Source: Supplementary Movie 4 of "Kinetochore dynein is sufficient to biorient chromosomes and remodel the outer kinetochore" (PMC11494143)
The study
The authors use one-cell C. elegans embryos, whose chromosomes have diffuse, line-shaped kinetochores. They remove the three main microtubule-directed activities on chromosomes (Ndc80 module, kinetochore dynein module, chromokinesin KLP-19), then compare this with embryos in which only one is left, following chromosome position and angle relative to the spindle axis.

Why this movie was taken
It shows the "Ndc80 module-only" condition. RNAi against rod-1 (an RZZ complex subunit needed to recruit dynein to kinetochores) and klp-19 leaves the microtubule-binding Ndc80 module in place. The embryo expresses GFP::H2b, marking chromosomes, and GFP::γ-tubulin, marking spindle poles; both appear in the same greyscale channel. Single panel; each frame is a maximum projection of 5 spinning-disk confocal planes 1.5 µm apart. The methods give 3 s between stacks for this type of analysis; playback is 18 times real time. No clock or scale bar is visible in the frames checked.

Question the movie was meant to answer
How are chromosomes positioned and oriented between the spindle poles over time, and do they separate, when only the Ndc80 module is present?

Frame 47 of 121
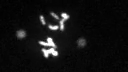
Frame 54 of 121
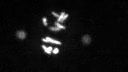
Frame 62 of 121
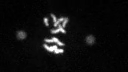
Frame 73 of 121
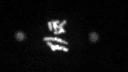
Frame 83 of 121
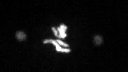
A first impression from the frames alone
The two groups enter opposite modes within about 20 s: one spreads along the spindle while the other contracts. Frames: until about frame 59 the lower group is the tighter one along the axis (about 28% of pole spacing) and the upper is looser (about 36%). Between frames 59 and 66 the lower group extends abruptly to near 38%, mostly by its junction chromosomes moving apart. Over the same and following frames the upper group shrinks steadily, to about 20% by frame 83. The extents are rough readings from the contact sheets. The poles separate smoothly throughout, so simple stretching of the spindle should not give opposite signs. Inference: Ndc80 couplings may strengthen at about this time, perhaps as end-on attachments mature. The prior geometry of each chromosome would then decide whether it is centred (pulled from both sides) or extended (each attached to one pole). The notes describe each group's fate but not this shared switch time.

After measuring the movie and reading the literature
Two chromosome groups briefly moved opposite ways
In the one available worm embryo left with only its Ndc80 chromosome-microtubule couplers, one parental chromosome group abruptly lengthened along the spindle while the other resumed a contraction already under way; the timing is no closer than chance would allow, and a shared cause was not tested.

What cannot be tested comes first: there is one Ndc80-only embryo, in projection, with no attachment marker. Recurrence, tilt and cause stay open.

When dynein and the chromokinesin are removed and Ndc80 is left, C. elegans chromosomes congress late and incompletely. The first reader saw the two parental groups part ways at about frame 60 and inferred that Ndc80 attachments matured then. I measured each group along the tracked pole axis.

Half of the observation holds, in 1 of 1 embryo. The lower group lengthens from 17.5 to 24.0 px (0.26 to 0.34 of pole distance) between frames 60 and 66, its largest rise, at three thresholds. It falls to 20.0 px by frame 70 and settles near 0.30. The upper group does not switch mode: it had been contracting since early frames, paused at 54-61, and resumed. Its loss during the jump is matched in 23 of 58 windows, and changes in the two groups are uncorrelated. Against my reading, the upper's change of slope at 62-64 is among its strongest 2-5%.

In single frames the rise comes from two overlapping chromosomes sliding end to end and an end-on chromosome tilting into the plane. Projection contributes, but the left-edge shift suggests some axial movement. There is no splice.

The maturation idea has an indirect test. Load-bearing attachments restrain pole separation, and RZZ loss delays them. Here poles separate steadily through frames 59-79 and stop at frame 80. Blank-slate and dynein-only poles do not stop. The best mark of collective load-bearing is thus about 20 frames after the proposed switch (inference). Weaker coupling earlier is not excluded, and recovery about 100 s after NEBD in a related mutant keeps the rival alive.

Opposite-sign changes occur in 3 of 4 other movies by either measure, commonly in dynein-only and chromokinesin-only. The blank slate has one weak window in pixels and none as a fraction; control has one only as a fraction. Opposite signs are therefore not specific to Ndc80, though the near-absence in the blank slate leaves room for it.

The paper reports delayed partial congression, mis-orientation and bridges. Its 120 s panel is this embryo at the peak, but its bounding box pools all chromosomes and would hide the crossover. Fig. 6 and Supplementary Figs 2-3 do not show this state. A congression pause followed by merotelic attachment is published for BUB-1 depletion.

I conclude that this is probably a coincidental episode of delayed congression. A shared switch has little support.

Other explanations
(a) Shared strengthening of Ndc80 couplings near frame 60 (about 10%). For: near-coincident timing; near-absence in the one blank-slate embryo; after NUD-2 loss, said to equal RZZ loss in this assay, pole separation starts recovering about 100 s after NEBD, not far from the figure time of about 120 s for frame 66. Against: in that assay load-bearing is read from restrained poles, and here poles separate until frame 80. Weak or unbalanced couplings that do not restrain poles are not excluded; there KLP-19 is present.
(b) Projection alone: tilt and overlap change the apparent lower extent (about 15%). For: end-on dot becoming elongated, overlap resolving, saturation. Against: left edge moves about 3.5 px while that chromosome stays elongated in the plane. No 3D data, so not settled.
(c) Uniform spindle stretching (under 3%): elongation smooth, signs differ.
(d) Segmentation, drift or splice artefact (about 2%): three thresholds agree; frame differences ordinary.

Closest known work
PMC11494143 (source; opened, passages): same embryo, delayed partial congression with mis-orientation; groups not separated, no switch time. Nearest.
PMC6303103 (opened, passages): BUB-1 depletion gives a congression pause in chromosome span together with a pole 'bump', then merotelic attachments. Closest outside paper to the upper group's pause and resumption; differs in perturbation, span is whole-embryo, plate forms.
PMC5818066 (opened, passages): rod-1(RNAi) or loss of NUD-2 delays load-bearing attachments; merotely and bridges. KLP-19 present, pronuclear groups not measured.
PMC10329006 (seen in search only): 4D tracking of holocentric chromosomes in oocyte meiosis, a method that could settle tilt.
LEFT AS NEW: only the per-group description of one embryo.

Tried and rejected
A single-hinge fit for a common change point: lower group's hinge 46-67, upper's 34-81 depending on window and measure, so no common time. First comparison with other movies was spoiled by a body outside the poles and pole leakage; repeated inside the poles. Uniform stretching tested with pole slopes and rejected. A circular-shift test on detrended traces (28 of 53 shifts as large in px, 20 of 53 as fraction) did not pick out frame 60 and has low power. Automatic matching to figure panels was impossible (figures not on disk); matched by eye.

